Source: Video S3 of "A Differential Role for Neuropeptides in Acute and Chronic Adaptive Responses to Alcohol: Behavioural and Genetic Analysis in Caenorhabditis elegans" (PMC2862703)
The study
The authors expose the nematode Caenorhabditis elegans to ethanol, either briefly or for hours, and study its behaviour in a 'food race', in which worms are placed on an agar plate on the opposite side from a spot of E. coli and must find their way to it.

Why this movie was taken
It is the example of a wild-type worm kept on 250 mM ethanol for 6 h, washed, and then tested on a food race plate without ethanol ('withdrawn'). Companion movies show an untreated worm and a worm filmed in the presence of ethanol. A single young adult is filmed on agar through a dissecting microscope, in greyscale, with no fluorescent marker; the worm is darker than its surroundings. There is one panel. Filming was done after 5 min on the plate; playback is 2 x normal speed. The methods describe 30 s recordings, but the exact time span of this file is unsure (52 frames, about 19 distinct). No clock or scale bar is visible.

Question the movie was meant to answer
How does a worm move, and what body postures does it take, shortly after removal from long ethanol exposure?

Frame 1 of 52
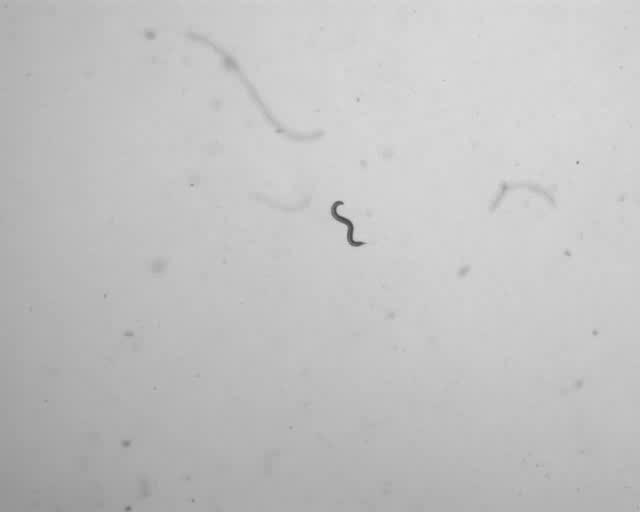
A single adult C. elegans lies on agar, its body a hydrostatic tube bent by 95 body-wall muscle cells in two dorsal and two ventral quadrants. In a normal worm, cholinergic motor neurons contract one side while GABAergic neurons relax the opposite side, and proprioceptive coupling passes each bend along the body. Lying on its side, the worm turns these dorsoventral bends into a flat wave that pushes against the agar. Command interneurons select forward or backward travel, and head circuits steer toward food odour.

Ethanol is known to act on this circuit partly by opening the BK potassium channel SLO-1, which damps transmitter release. Six hours of exposure gives the nervous system time to adapt, so removing the drug may leave that adaptation unopposed; the movie asks how this shows in posture and movement.

The worm now holds muscle tone and alternating bends, so it is neither limp nor paralysed. The sharply tapered end is the tail; the blunt end, probably the head, is curled into a tight hook, deeper than the shallow waves typical of cruising worms. The tail is also sharply bent. One frame cannot separate a withdrawal posture from an ordinary reversal or turn, nor show whether the worm is advancing.

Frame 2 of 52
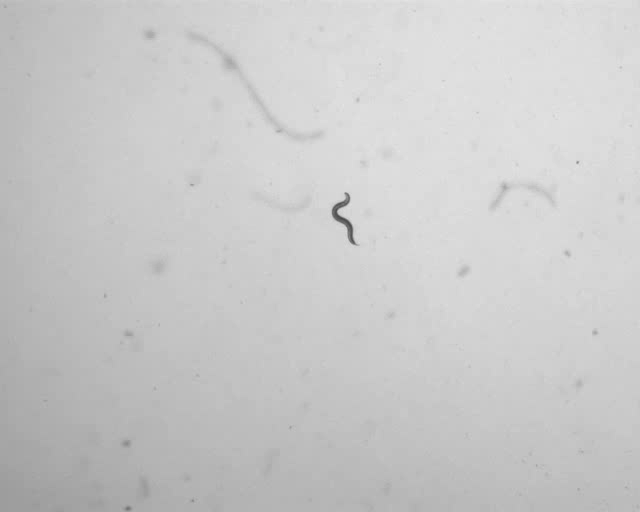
The worm is crawling forward, with its motor circuit starting a new bend at the head and passing older bends toward the tail. The blunt end has uncurled from its hook and pushed ahead, now curving the opposite way. The first deep bend stays almost in place on the agar but lies farther back along the body, while the tail is drawn forward through its former corner and straightens. This supports the blunt end being the head and makes a reversal unlikely over this interval.

Motor neurons have probably switched the active side in the head and neck, while proprioceptive coupling carries the earlier bend backward. With little sideways slip, the wave becomes thrust, so six hours of ethanol and its removal have not abolished coordinated propulsion. The bend behind the neck remains steep, which may reflect exaggerated flexion after withdrawal, but one step cannot distinguish that from a turn or give a speed.

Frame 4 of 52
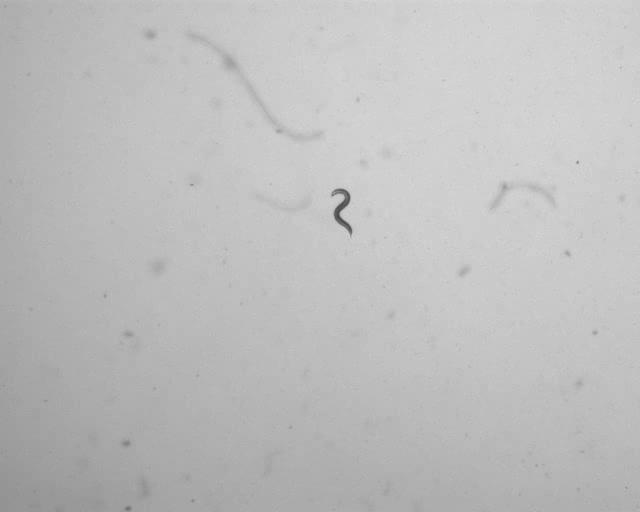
The worm keeps crawling forward while its head and neck muscles drive the newest bend much deeper. The head, already turning in frame 2, has swept further round the same way and now points partly back toward the tail. Its paler front, probably the pharynx ahead of the dark intestine, supports the earlier head assignment.

The older, opposite bend stays nearly fixed on the agar while the body slides through it, now reaching closer to the tail, and the tail follows by only a small fraction of a body length. Thrust is therefore still good, but much of the head's path goes into curling sideways, so the worm stays compact and gains little net distance.

Head motor neurons are probably holding one side contracted longer or more strongly before switching. Excess excitation, unmasked by removing ethanol, could do this. A single steep steering turn would look the same; repeated deep bends on both sides would favour withdrawal.

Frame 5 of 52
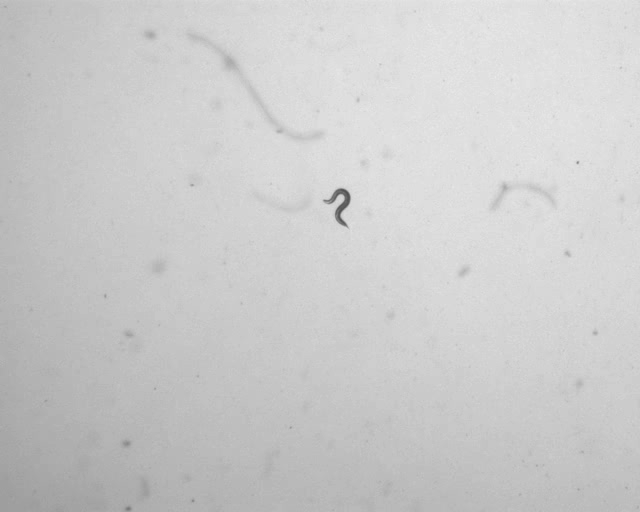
The worm's head and neck have switched sides, ending the curl instead of tightening it into an omega turn. The nose now flicks outward, away from the tail, with a sharp kink behind it. The deep bend stays almost in place on the agar and now lies behind the neck, while the tail has been drawn up by roughly a tenth of a body length toward the older, opposite bend.

Motor neurons on the formerly relaxed side have probably taken over in the head, while proprioceptive coupling hands the deep bend to the muscles behind it. Alternation and backward wave travel therefore still work, and the strong flexion was not a locked contraction. Steep bends have now formed on both sides in succession, which makes a single steering turn less likely and fits exaggerated flexion after withdrawal. Without the untreated worm, that remains tentative. The worm is folded into a short span, so crawling along its own curve gains little net distance.

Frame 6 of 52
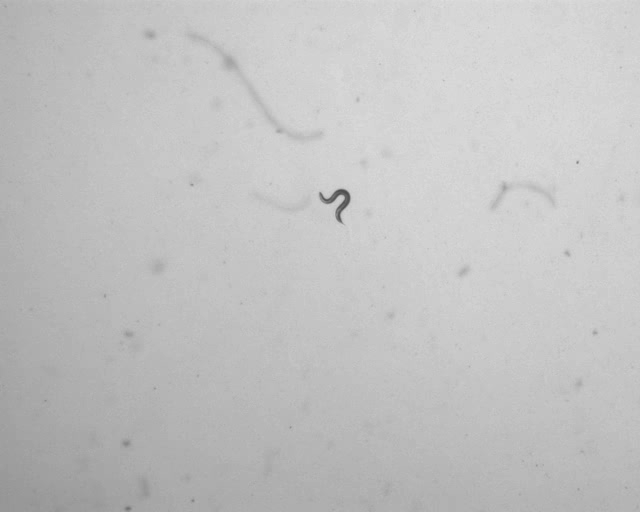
The worm has turned the head flick of frame 5 into a full new body bend, so head-to-tail propagation continues while it crawls forward. Its nose has swung round further the same way, and the sharp kink behind it has broadened into a rounded bend of the neck. The previous deep bend keeps its place on the agar and now sits near mid-body, still almost a hairpin. The tail has slid up by about another tenth of a body length, so the oldest bend now lies close to the tail tip, still about as sharp as before.

Neck muscles on the newly active side have probably been recruited behind those of the head, while GABAergic inhibition relaxes the opposite side. Three alternating bends now share the body, roughly the number in normal crawling, so the wave's spacing looks ordinary while its depth does not. That points to excessive flexion per bend rather than lost coordination, consistent with withdrawal, although sharp local steering remains possible.

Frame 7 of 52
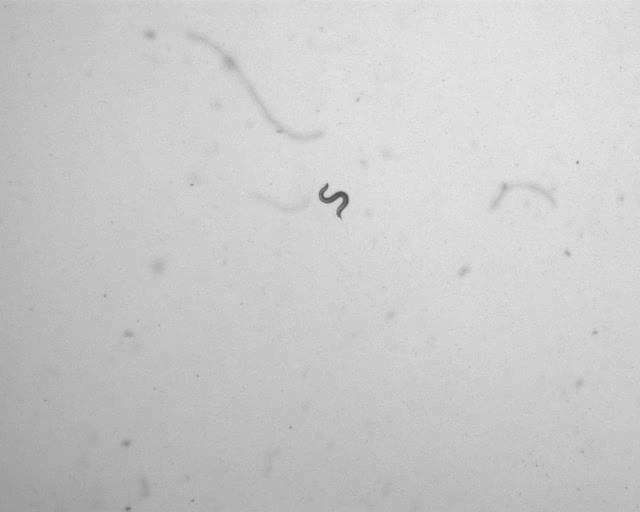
The worm deepens its newest bend while crawling forward, so the neck repeats on this side the steep flexion it made on the other side by frame 4. The head has swung round in the same direction and the neck is now a tight U, with the body folded into a compact S. The mid-body bend holds its place on the agar as the body slides through it, and the tail is drawn up by slightly less than a tenth of a body length. The oldest bend persists as a short, sharp crook near the tail.

Successive deep bends on opposite sides favour a general increase in flexion over one steering turn. Motor neurons on each side probably drive their muscles too long or too strongly before the switch, perhaps because adaptation to ethanol now acts unopposed. The very tip of the nose may be starting to turn back, but this is slight.

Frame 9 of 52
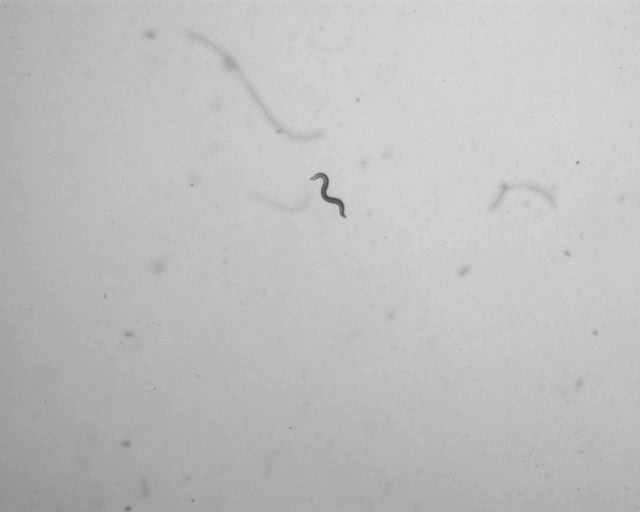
The worm switches sides at the head again and releases the tight fold as it extends forward. First the head pushes out of the neck U and straightens; then the nose swings into a sharp new hook on the opposite side, bearing out the slight turn suspected in frame 7. The former neck bend now lies nearer mid-body, and the older bend has shallowed toward the tail. The tail tip hardly advances, shifting only a little sideways, so much of the head's progress comes from unfolding, with the nose-to-tail span growing by roughly a third.

Neck muscles on the contracted side have probably relaxed as GABAergic inhibition arrived and the opposite side took over. The posterior bend moves inward as it opens, so not all bends stay fixed on the agar: some slide sideways. Extreme flexion therefore comes and goes. This tempers my case for uniformly exaggerated bending; withdrawal may instead make depth irregular, though steering between deep bends remains possible.

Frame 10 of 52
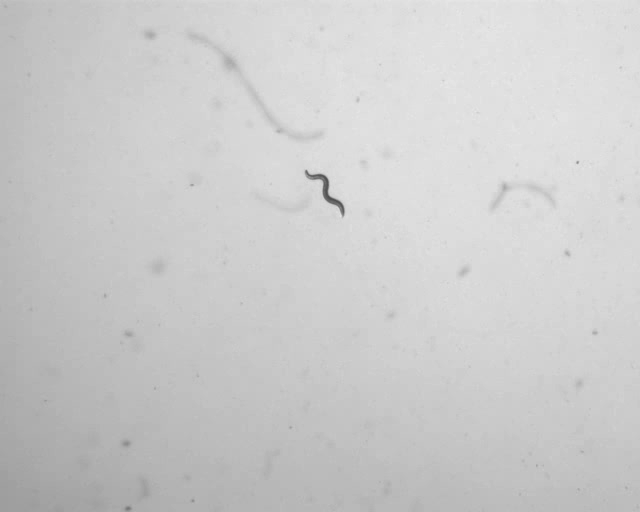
The worm's head switches sides again while the body behind keeps crawling forward through a shallower wave. The nose, hooked over in frame 9, now kicks sharply the opposite way. The former head hook has become a rounded bend behind the neck, so the bend was passed backward rather than lost. The mid-body bend barely moves on the agar, so grip looks better than in the previous interval. The small crook at the tail straightens, which swings the tail tip sideways by about a twentieth of a body length with little forward gain.

The kink is confined to the front of the head, where muscles have their own motor neurons (such as RMD and SMD), so it may be a brief exploratory flick or the start of the next body bend. The nose-to-tail span grows by about a seventh, and the trunk approaches an ordinary crawling wave. This supports intermittent over-flexion rather than a constant deep posture, and shows that the circuit can still produce moderate bends soon after withdrawal.

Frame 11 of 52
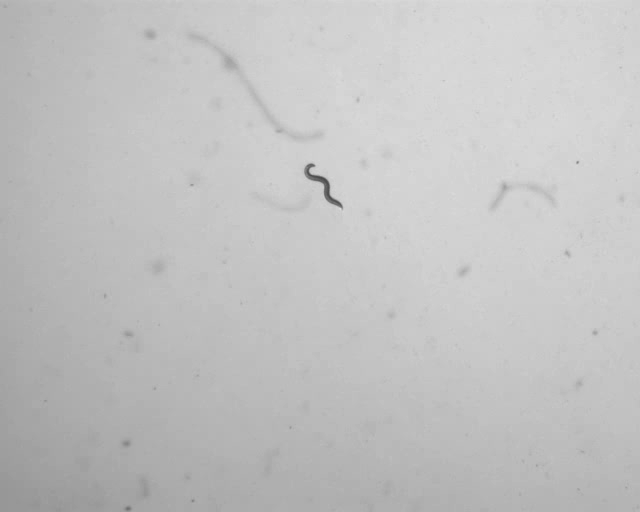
The worm commits the head kick of frame 10 to a full bend, so that kick was the start of a new body wave rather than a brief exploratory flick. Its nose swings further round the same way until head and neck form a hook of about half a turn, with the nose pointing back across the body's line of travel. The two bends behind nearly hold their place on the agar, slipping back only slightly, and the tail follows by about a tenth of a body length as its last bend straightens. Traction and wave travel therefore continue while the nose curls away.

The trunk keeps moderate bends, so the excess flexion is now anterior. Head and neck motor neurons are probably driving one side well past the usual switching point, perhaps through disinhibition after ethanol removal. Deep hooks have now recurred on both sides, which strengthens the case for repeated over-flexion over one steering turn, although an omega turn could begin this way.

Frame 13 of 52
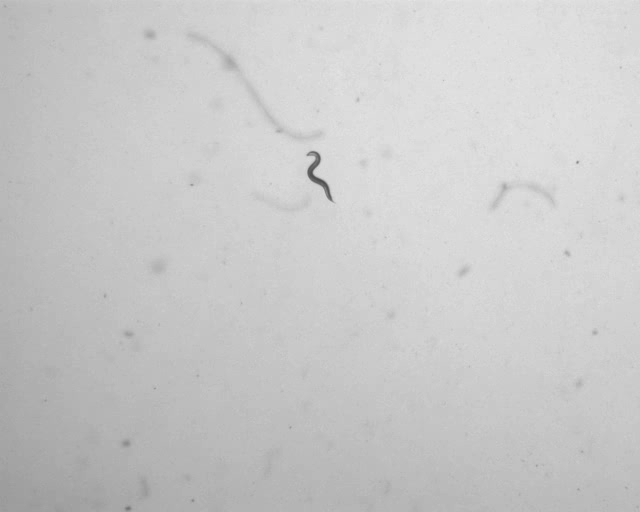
The worm's head circuit switches sides again, so the hook of frame 11 opens instead of closing into an omega turn. The nose first flicks outward, then curls over the opposite way into another hook of about half a turn. The old head hook almost keeps its place on the agar and becomes a steep bend behind the neck, while the tail follows by roughly a seventh of a body length. Thrust and wave travel therefore continue.

Deep head hooks have now alternated sides in frames 9, 11 and 13, which makes a single steering turn an unlikely explanation. Head and neck motor neurons probably still alternate in order, but drive each side too far before the opposite side takes over. The trunk bends shallow toward the tail, and the rear is nearly straight, so over-flexion decays as it is passed backward. Withdrawal excitability could explain this, although normal foraging sweeps also concentrate bending at the head, and only the untreated worm can set that baseline.

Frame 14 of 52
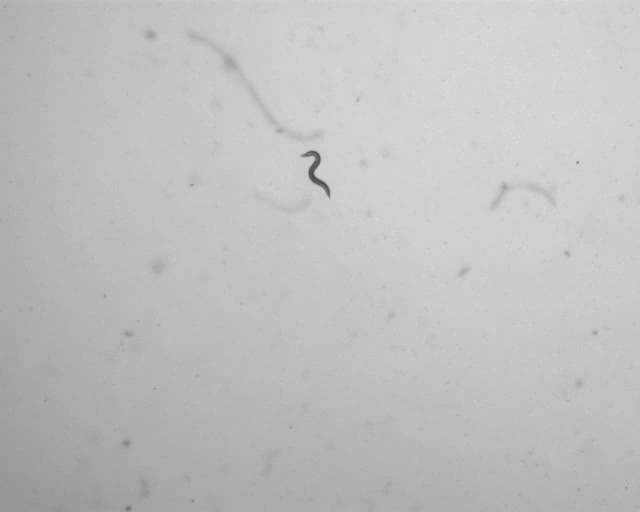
The worm crawls forward with good grip, and its head stops curling and extends out of the hook of frame 13. The nose slides ahead by roughly a tenth of a body length and now points sideways rather than back toward the trunk. The tail follows by about the same distance, so this progress is true translation rather than mere unfolding. The former head hook stays almost fixed on the agar as a rounded neck bend, and the opposite bend behind it slips back only slightly. The rear, nearly straight before, curves a little as the last shallow bend reaches it, so that bend weakens but still travels to the tail.

Head muscles on the contracted side are probably relaxing as the opposite motor neurons take over. The nose tip levels off slightly, which may be the start of that switch, but no new bend has formed. Head over-flexion again ends without an omega turn, so withdrawal, if responsible, deepens bends without blocking their release.

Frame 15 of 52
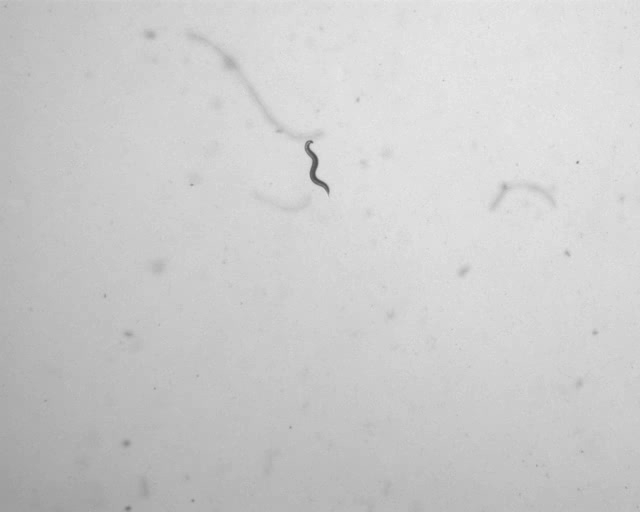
The worm's head circuit switches sides, as the nose-tip levelling in frame 14 hinted. The nose curls over the opposite way into a tight hook, and a broader bend on that same side forms in the neck behind it. The previous neck bend is now much shallower and lies nearer mid-body. The front of the worm advances by roughly a sixth of a body length, but the tail follows by only about a twentieth, so most of this progress comes from unfolding. The trunk bends also slip back slightly, so grip is weaker than in the last interval. The final bend nevertheless reaches the tail, which curves more.

Motor neurons on the newly active side have probably taken over the head and neck while inhibition relaxes the other. The trunk now carries a moderate wave close to ordinary crawling, while extreme flexion is confined to the nose. This again supports intermittent, mainly anterior over-flexion. Withdrawal may produce it, but a normal foraging movement could make such a brief hook.

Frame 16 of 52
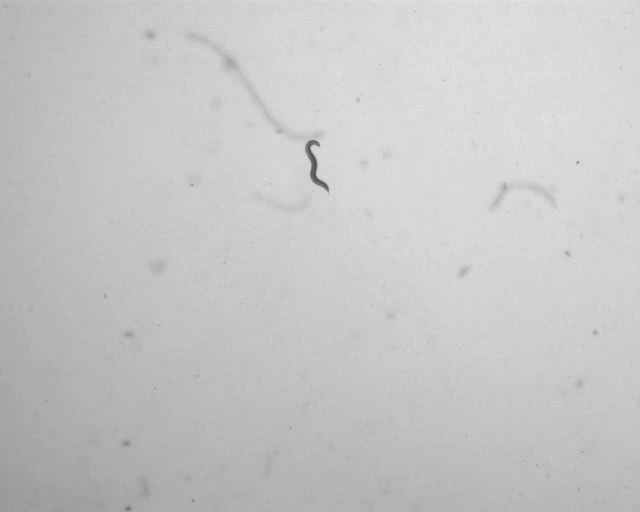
The worm turns the tight nose hook of frame 15 into a full head-and-neck bend, so that hook began a body wave and was not the brief foraging movement I allowed for. The nose slides on around the same curve by roughly a tenth of a body length, and the hook widens into a rounded arch of at least half a turn, with the nose pointing back toward the tail.

Neck muscles have probably been recruited behind those of the head on the same side. The two trunk bends nearly hold their place on the agar, slipping back a little, and the tail follows by about a twentieth of a body length. Thrust continues, but the arch's leading edge gains almost no ground because the head's travel goes sideways.

Over-flexion has again built up at the front while the trunk stays moderate. This fits prolonged one-sided head drive after withdrawal, though a steering turn could start the same way.

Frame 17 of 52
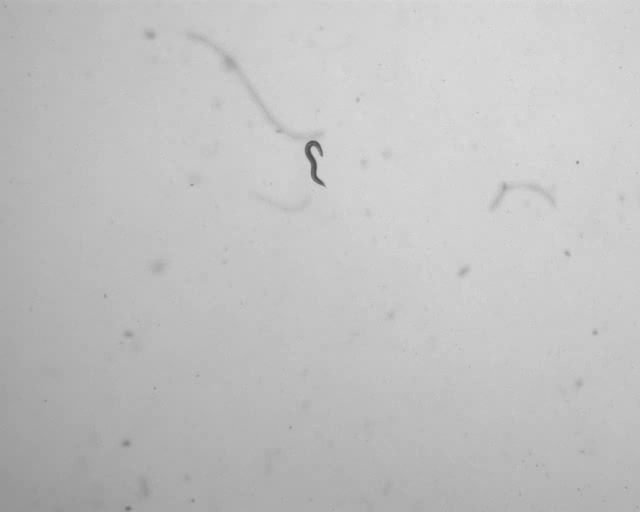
The worm is threading itself through the arch it made in frame 16, so its path now doubles back on itself. The nose slides on by about a seventh of a body length and points toward the tail, alongside the trunk. The arch stays almost fixed on the agar and now bends the neck rather than the head. The tail follows by roughly a tenth of a body length and its final crook straightens, so most of this is real forward crawling with good grip.

The head itself has straightened and no longer curls inward, so its muscles on the active side are probably relaxing while those of the neck hold the bend passed back to them. No opposite head bend is clear yet.

This reorientation resembles a shallow omega turn, though the head has not met the body. Over-flexion after withdrawal could misdirect travel this way even while propulsion works, but deliberate steering would look the same until the next switch.

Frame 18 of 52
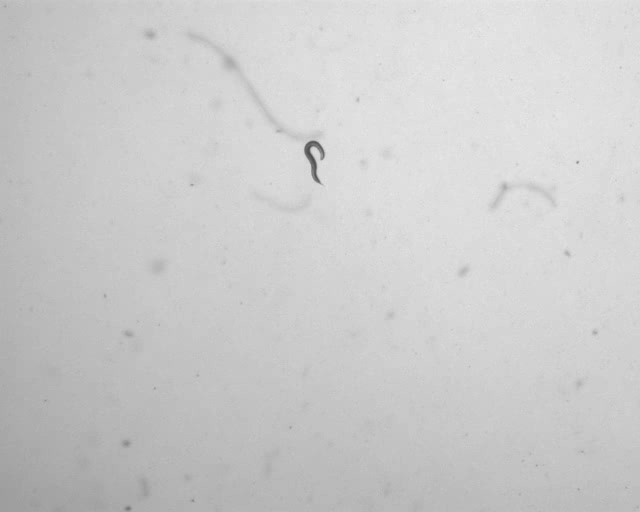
The worm tightens its turn instead of switching sides, with the head curling further around the same way. In frame 17 the head lay fairly straight alongside the trunk; now the nose hooks inward toward it, and the front bend exceeds half a turn. This weakens my frame 17 suggestion that the active-side head muscles were relaxing: they have probably stayed contracted or been driven again.

The arch keeps its apex on the agar, while its head-side limb bulges slightly outward. The tail advances by only about a twentieth of a body length and its last bend softens, so propulsion continues, but more slowly than in the last interval, and most of the change is head curling.

Prolonged one-sided drive to head and neck now makes the posture closer to an omega turn, although the nose has not touched the body. Over-flexion after withdrawal could produce this, but so could a deliberate reorientation, which in normal worms is typically a deep ventral bend; I cannot tell ventral from dorsal here.

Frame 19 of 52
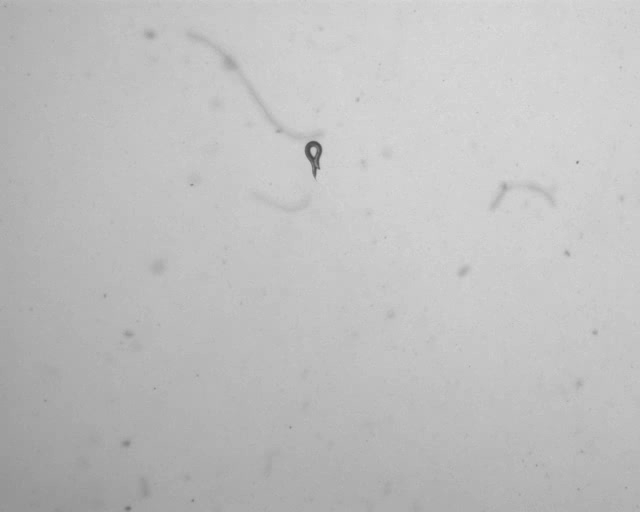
The worm closes its turn into a loop, completing the omega-like posture that earlier hooks stopped short of. The head reaches the rear half of the trunk and lies against it, with the nose pointing tailward. The arch keeps its apex on the agar while the tail slides up and sideways by roughly an eighth of a body length and its last bend straightens. Forward thrust therefore continues, and crawling as well as curling brings head and trunk together.

The inward hook of frame 18 has gone: the front of the head now angles slightly away from the trunk. Head motor neurons have probably begun switching sides while neck muscles hold the loop, although contact with the body could also deflect the nose.

In normal worms omega turns often follow reversals, but none preceded this one in the frames seen. That leaves room for withdrawal-driven over-flexion, though spontaneous reorientation remains possible. Either way, forward propulsion now sends the worm back along its own body.

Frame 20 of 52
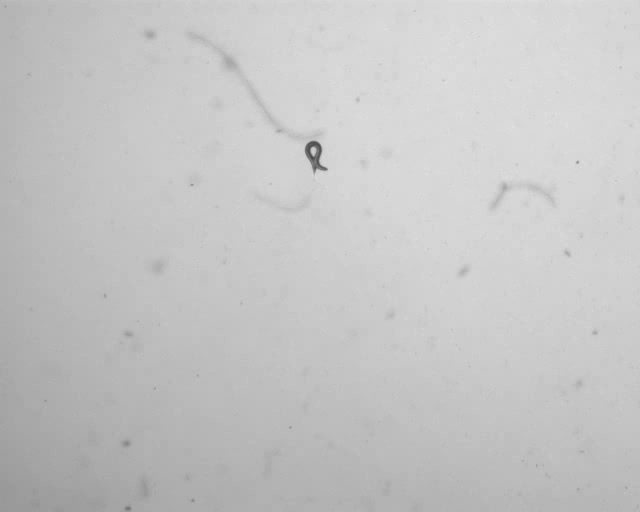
The worm's head circuit switches sides, ending the inward curl of its omega-like turn. The head, which lay along the rear trunk pointing tailward, now bends sharply outward and points almost at right angles to it, while the neck still rests against the body near the tail. This bears out the switch suspected in frame 19. Contact alone is a poor explanation, because the head bends well past the point where the trunk could deflect it.

Head motor neurons have probably taken over on the formerly relaxed side, while the muscles behind the neck hold the older bend. That loop keeps its apex on the agar, and the tail follows by roughly a tenth of a body length, so grip and forward crawling persist during the switch.

The head leaves without crossing the body. Even the deepest flexion so far is therefore released in sequence and not locked, which fits delayed switching after withdrawal, although a normal omega turn also ends this way.

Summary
A crawling C. elegans makes thrust by contracting dorsal and ventral body-wall muscles alternately. Excitatory and inhibitory motor neurons set the active side, and proprioceptive coupling passes each bend tailward against the agar. With no clock and an uncertain time span, I can time events only by frame. In frames 1–7 the worm crawled forward through near-hairpin bends on alternating sides and folded into a compact S. In frames 9–11 it unfolded into a more moderate trunk wave while its head made deep hooks on alternating sides. Frames 13–15 continued that pattern, with bends shallowing toward the tail. From frame 16 the front bend deepened without switching; by frame 19 the head lay along the rear trunk in an omega-like loop, and in frame 20 it bent outward while the tail kept advancing. The body moved roughly one body length over frames 1–20. In the rest of the file (frames 21–52) the worm left the loop, crawled away, closed a second loop at frames 36–42 and turned back. No reversal was seen. Adaptation left unopposed by ethanol removal could cause the over-flexion, but the movie shows no neural activity.

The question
Largely answered for this worm, not for the cause. After withdrawal it was neither paralysed nor uncoordinated: bends formed at the head, alternated sides and travelled tailward with mostly good grip. Its body slid forward along itself by about a tenth of its length per frame, as did the untreated companion worm. Posture was what differed. The deepest bend was typically about 145° against about 80° in the untreated worm, with a similar number of bends along the body, and the second withdrawn worm was bent about as deeply (about 140°). More ordinary trunk waves appeared in between (frames 10, 15), so over-flexion varied in depth. Steep bends and two loops wasted the crawling: over all 52 frames the worm covered about three body lengths but ended only about a fifth of a length from its start, which would make crossing a food race plate inefficient. With one untreated and two withdrawn worms, no visible food and frame timing unsure, the movies cannot prove that withdrawal caused this.

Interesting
1. Bending was deepest at the front and often faded tailward (frames 11–16), but the untreated worm also bends most at the head. The withdrawn worm was more curved along its whole length, by about a quarter at the head and nearly a half at mid-body. Over-flexion is therefore probably general, arising in ventral cord motor neurons or muscle as well as in head circuits. Pattern fairly sure for these worms, cause unsure. Test by measuring curvature along the body in many treated and untreated worms, and by calcium imaging of head and ventral cord motor neurons, with slo-1 mutants included.

2. Both omega-like turns began during forward crawling (frames 16–20 and 34–42), whereas the untreated worm made its omega turn straight after a reversal. In normal escape, tyramine released during reversal quiets the GABAergic RME head neurons and so allows the deep head bend [PMC6062986]. Delayed side switching, or weakened inhibition without a reversal, could turn an ordinary bend into a reorientation. Fairly sure no reversal occurred; the mechanism is a guess. Test by counting turns with and without reversals, marking ventral and dorsal sides, imaging RME, and silencing head motor neurons such as SMD.

3. The first turn began as the head reached a faint, fixed, curved mark (frames 15–16). If it is a ridge or scratch in the agar, touch may have triggered the turn. Low confidence: the mark is out of focus and may lie in another plane, and the second loop formed about a body length away from it, though near fainter spots. Test on smooth agar, and with touch-defective mec-4 and osm-9 mutants.

